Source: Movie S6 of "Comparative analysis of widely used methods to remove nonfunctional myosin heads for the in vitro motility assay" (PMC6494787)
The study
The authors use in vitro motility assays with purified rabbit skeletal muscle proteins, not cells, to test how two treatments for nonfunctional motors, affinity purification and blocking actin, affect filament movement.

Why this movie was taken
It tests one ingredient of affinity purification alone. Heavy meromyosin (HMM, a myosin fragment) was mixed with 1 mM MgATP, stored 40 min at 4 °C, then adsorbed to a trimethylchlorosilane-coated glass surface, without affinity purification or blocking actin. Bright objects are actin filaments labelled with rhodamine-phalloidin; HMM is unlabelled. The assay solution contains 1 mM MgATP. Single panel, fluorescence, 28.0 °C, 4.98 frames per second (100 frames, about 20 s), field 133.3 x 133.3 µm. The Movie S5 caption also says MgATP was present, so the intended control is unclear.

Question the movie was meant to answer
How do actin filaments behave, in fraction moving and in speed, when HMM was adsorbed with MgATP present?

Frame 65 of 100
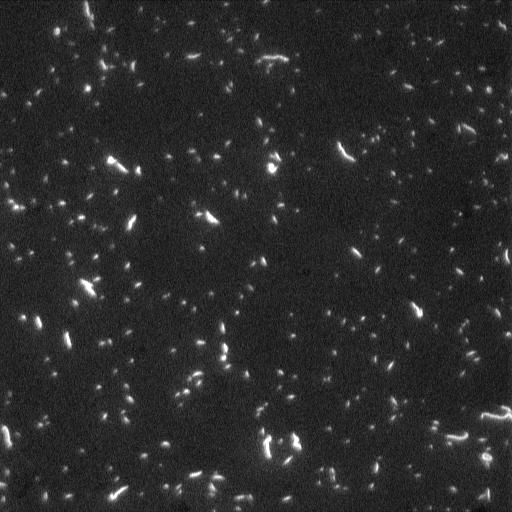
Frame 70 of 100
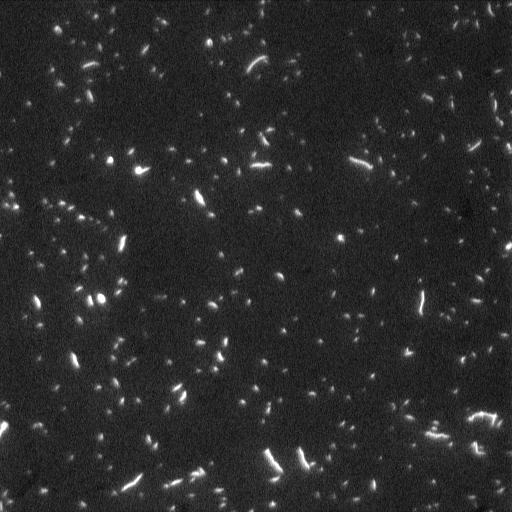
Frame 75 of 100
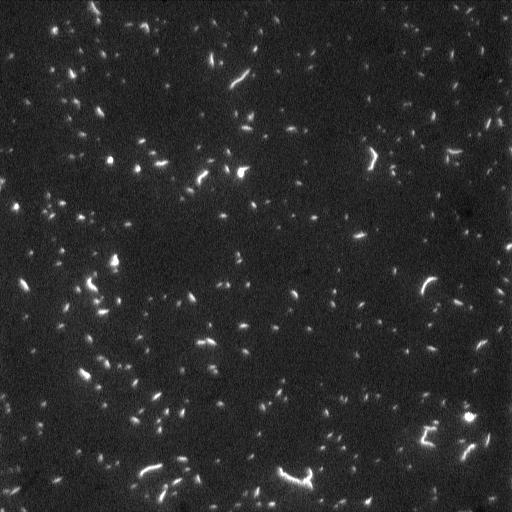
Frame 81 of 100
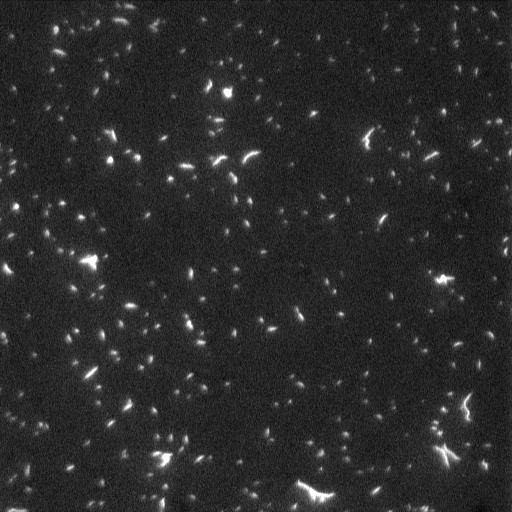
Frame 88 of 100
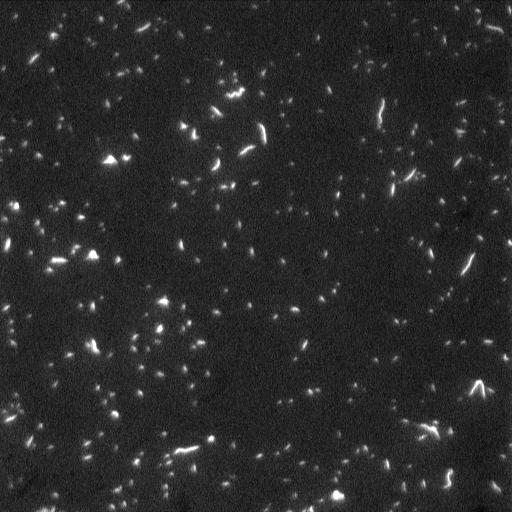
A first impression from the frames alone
One long filament slides through repeated knots and hairpins for 6 s but barely leaves the place where it first collapsed. Frames show what looks like one 7-8 µm filament that arches (70), packs into a spot (74-77), unwinds as a wavy body (80-83), doubles into an inverted V (88), crumples (91-95) and opens into an S (100). The notes treat these as separate reversible episodes. Linked together, they give a net displacement from frame 70 to 100 of only about 5 µm by eye, although gliding at 5 µm/s for 6 s would give about 30 µm of path. A similar long filament in the upper right covered about 26 µm between frames 75 and 100 with no such trapping. Established knowledge: a freely gliding filament's path persists over several µm or more, so occasional full reversals are expected but a run of them is not. Inference: this patch has sparse motors or a cluster of resistive heads that repeatedly stop or deflect the tip, or this filament carries its own defect, such as a bound dead motor at the tip or a damaged front. Reversible folding would then be clustered rather than evenly spread.

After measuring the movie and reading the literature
One gliding filament turns back three times
One long actin filament really does turn back three times in about six seconds and ends about five micrometres from where it was, but it turns at three different places and mostly at normal speed, so it is best read as an unlucky run of the sharp turns seen on surfaces not cleared of dead myosin heads, a cause the movie cannot show directly.

What could not be tested, first: dead heads are not visible, no tracked short filament revisited the three corners, and there is one movie per condition. The cause is therefore inferred.

A gliding actin filament is pushed along its whole length, and its path is set by where its front goes. If the front is caught, the rear keeps coming and the filament folds.

The first reader's observation holds. It is one 7-8 µm filament from frame 63 to 100. It piles into a spot (70-78), unwinds, then hairpins at 84-86 and 93-95. Its centroid ends 5.3 µm from its frame-70 position, while the tip averages 5.45 µm/s and travels 26 µm in frames 77-100. The reading that it is trapped where it first collapsed is only partly right: the corners lie 6-10 µm apart, and the tip's own net displacement is 13.5 µm.

Whether it is exceptional depends on the measure. Other long filaments in S6 reach 6 s net displacements of 5.6 and 7.0 µm, and random steering at this movie's path persistence makes one such window likely (P about 0.67). Against that, three turns at the strict turn rate would be rare (P=0.0012 per window), although that detector sees only one of this filament's three.

Controls favour dead heads, with exceptions. Strict turns of moving short filaments total 72 in 12,180 µm in the three untreated movies and 10 in 12,474 µm in the three treated ones; all nine pairings differ before correction. Long filaments stay within 8 µm in 3/19 (S6), 2/16 (S5) and 1/3 (S1) windows, against 0/54 treated. But middle-sized objects show no significant difference (p=0.1), S1's turns come from three tracks, and automatic long-filament reversals do not separate treated S3 from S5 or S4 clearly from S6.

Turns are no nearer to neighbours than other moments, yet a short filament touched this tip at frame 84, so a collision may explain that turn. Turns do not cluster significantly in S6, with low power. A filament-borne defect is not excluded.

The source paper calls dead heads obstacles and plots motile fraction and speed; passages searched do not mention turning. The nearest paper opened simulates actin pinned at one end and says inactive motors can pin filaments; brief tip pinning is described for microtubules. This is an example of a known kind. The turning-rate comparison is a lead that needs replicate movies matched for filament length.

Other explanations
1. A local patch of dead heads or sparse motors (about 12%). For: neighbouring long filaments also fold nearby; turn pairs slightly above chance within 4 µm (86 vs 71.9, p=0.09). Against: three separate corners; 24 vs 18.5 pairs within 2 µm, p=0.14; short filaments in the patch made 0 turns vs 1.6 expected. The needed test, other filaments crossing the same corners, cannot be run: 0 tracked short filaments came within 1.5 µm. These tests used the loose detector.
2. A defect carried by this filament (about 12%). For: three turns in one filament; 16 tracks with at least 3 turns vs 10.9 expected (range 6-16), at the edge of chance; strict-count P=0.0012. Against: normal tip speed for 6-10 µm between turns. Cannot be excluded.
3. Collisions (about 9%). For: a short filament meets the tip at frame 84 and others are close at 94, so 2 of 3 turns have a neighbour. Against, in general: nearest neighbour 4.9 µm at turns vs 5.0 elsewhere; at similar object density S5 turns more than S2.
4. Identity swap or image artefact (under 2%): checks.
5. MgATP during adsorption: not supported; S1 (no purification) turns too and S4 does not. S5's MgATP status is unclear, so this is not a clean test.

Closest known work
Nearest opened: PMC12056559 (opened by keyword), simulations of actin pinned at one end and spiralling or beating on motors; states that defects or inactive motors can pin a filament end, citing Bourdieu 1995 (not opened). Same: held front, rear pushed. Different: permanent pin, no catch-and-release run.
PMC9719553 (opened by keyword): kinesin-driven microtubules pinned at the leading tip, some for one frame, bend and break. Same: brief tip capture. Different: microtubules, breakage.
PMC5524339 (opened by keyword): mutant myosin with HMM gives intermittent sliding; speed, not turning; filaments over 4 µm excluded.
PMC6494787 (source, opened in part): dead heads as obstacles; no path shape.
PMC1282154 (Winkelmann 1995): not in the open collection, and among the likeliest places for prior description.
What is left as new: only a turning-rate count across treatments.

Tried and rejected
Loose turn detector (120° over 4 frames): many sampled events were stalls, so 2.49 per 100 µm is inflated. Strict detector: finds 1 of 3 focal turns. Automatic centroid reversals of long filaments: 10 in 234 filament-s (S6), 26 in 273 (S5), 4 in 26 (S1), 2 in 223 (S2), 11 in 119 (S3), 6 in 228 (S4); S3 equals S5 and S6 is near S4, which goes against the treatment reading. I suspect linking errors in fast S3 (9.6 µm/s) but did not verify that. The tracker lost the focal filament in its folds, so it was hand-read. Clustering tests: no significant excess in S6; S1 showed one at 8 µm (65 vs 39.9, p=0.004). Size stratification partly weakened the treatment contrast.

